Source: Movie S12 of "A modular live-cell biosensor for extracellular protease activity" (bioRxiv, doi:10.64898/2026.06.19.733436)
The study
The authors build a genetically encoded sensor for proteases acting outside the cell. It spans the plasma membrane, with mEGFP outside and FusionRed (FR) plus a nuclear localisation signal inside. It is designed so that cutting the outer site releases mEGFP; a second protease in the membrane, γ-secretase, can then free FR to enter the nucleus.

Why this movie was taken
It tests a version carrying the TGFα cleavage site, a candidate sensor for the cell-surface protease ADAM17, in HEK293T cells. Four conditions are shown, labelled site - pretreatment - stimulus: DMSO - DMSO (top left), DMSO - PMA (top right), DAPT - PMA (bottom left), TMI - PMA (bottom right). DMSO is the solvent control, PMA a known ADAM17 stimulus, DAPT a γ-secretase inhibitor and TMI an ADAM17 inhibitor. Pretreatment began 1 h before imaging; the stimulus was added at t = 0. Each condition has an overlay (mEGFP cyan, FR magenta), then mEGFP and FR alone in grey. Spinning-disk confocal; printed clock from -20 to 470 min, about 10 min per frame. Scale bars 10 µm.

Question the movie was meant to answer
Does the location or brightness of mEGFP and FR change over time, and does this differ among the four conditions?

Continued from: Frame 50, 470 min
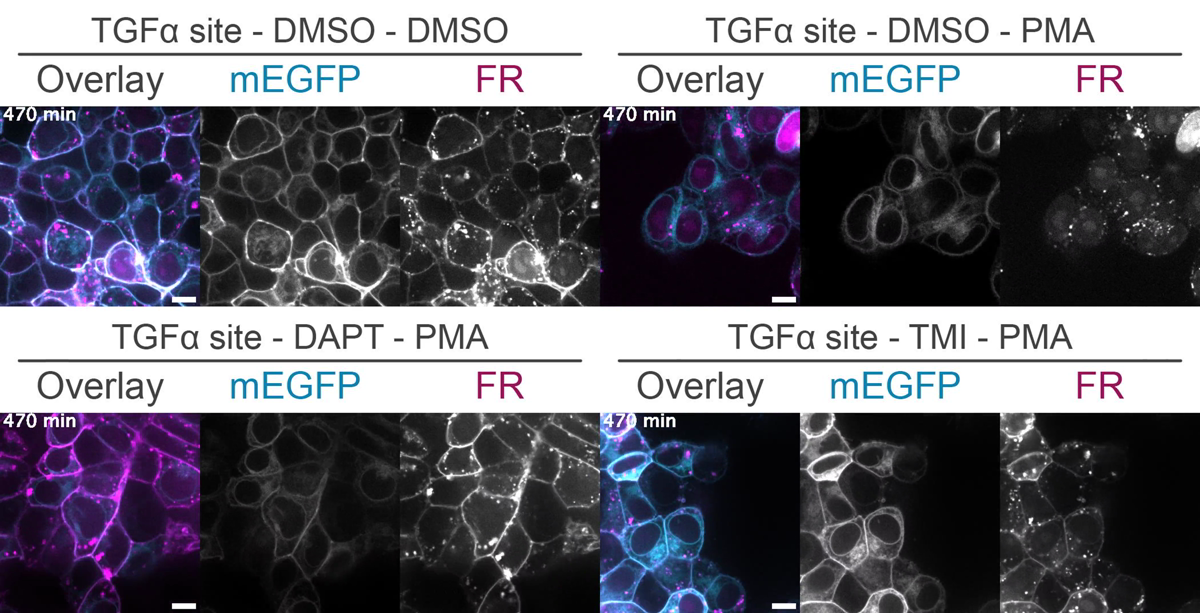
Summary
The sensor behaves like a shedding substrate processed in two steps. At -20 min, intact sensor puts mEGFP and FR together at HEK293T cell borders, with some nuclear FR suggesting basal cleavage. After PMA, DMSO-pretreated cells lose border mEGFP and fill their nuclei with FR from about 20 min; nuclear FR peaks at about 2.5 times its start at 60-70 min. DAPT cells lose border mEGFP but keep FR there and dark nuclei, which fits a shed stub that γ-secretase cannot cut. TMI cells keep both markers at their borders, so shedding is blocked upstream. The blocks last to 470 min, but nuclear FR in DMSO-PMA cells falls steadily from about 80 min, returns to its starting level by about 250 min and ends near half of it, probably as turnover exceeds supply. Perinuclear mEGFP persists, probably as new sensor in the secretory pathway. PMA-treated cells also move, crowd and retreat even with either inhibitor, so this remodelling is separable from sensor cleavage. Unstimulated cells keep their joined, double-marked borders.

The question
Yes, clearly for location: both markers change over time, and differently among the conditions. Comparing -20 with 80 min shows it best. DMSO-PMA cells lose surface mEGFP and gain nuclear FR, DAPT-PMA cells lose only surface mEGFP, and TMI-PMA and unstimulated cells largely keep both at borders. FR stays lower in nuclei than in cytoplasm under DAPT and TMI throughout, but reverses in many DMSO-PMA cells from about 60 min until it evens out near 420-450 min. Brightness also changes, in a rise and fall of nuclear FR only in DMSO-PMA cells, but less exactly, because cells move, leave the field and change focus, and expression varies. There is one field per condition. In the companion Movie S10, PMA moves cells carrying a sensor without a cleavage site but sends no FR to their nuclei, so the response needs the site. Without ADAM17 knockout under PMA, related TMI-sensitive proteases remain possible.

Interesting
1. FR concentrates in round intranuclear bodies after PMA (80 min). They are probably nucleoli, holding the basic NLS through RNA; fairly confident of nucleoli, less of the cause. Test with a nucleolar marker and a different NLS. Such binding could affect how long the readout lasts.

2. Nuclear FR in DMSO-PMA cells declines almost as soon as it peaks (80-250 min and on), and cytoplasmic FR dims too. Confident that it falls: unstimulated nuclei do not fall over 80-250 min, arguing against bleaching alone, and PMA fields in Movie S10 also fall after a peak. Degradation after a single burst of supply is the likely cause; moderately confident. Test with proteasome inhibition, a translation block and z-stacks. If so, the sensor reports recent rather than total cleavage.

3. DAPT cells' border mEGFP contrast drops to about a fifth of its start by 280 min, then edges up to about a quarter by 460 min, and DMSO-PMA cells gain faint outer mEGFP lines. PMA removes mature ADAM17 from HEK293 cells within hours and abolishes shedding by 6 h (PMC5059621), so new sensor may begin to survive; low confidence, as overlap and focus could explain it. Test with ADAM17 blots and a second stimulus at 6 h. Late frames may then report lost protease rather than continued activation.

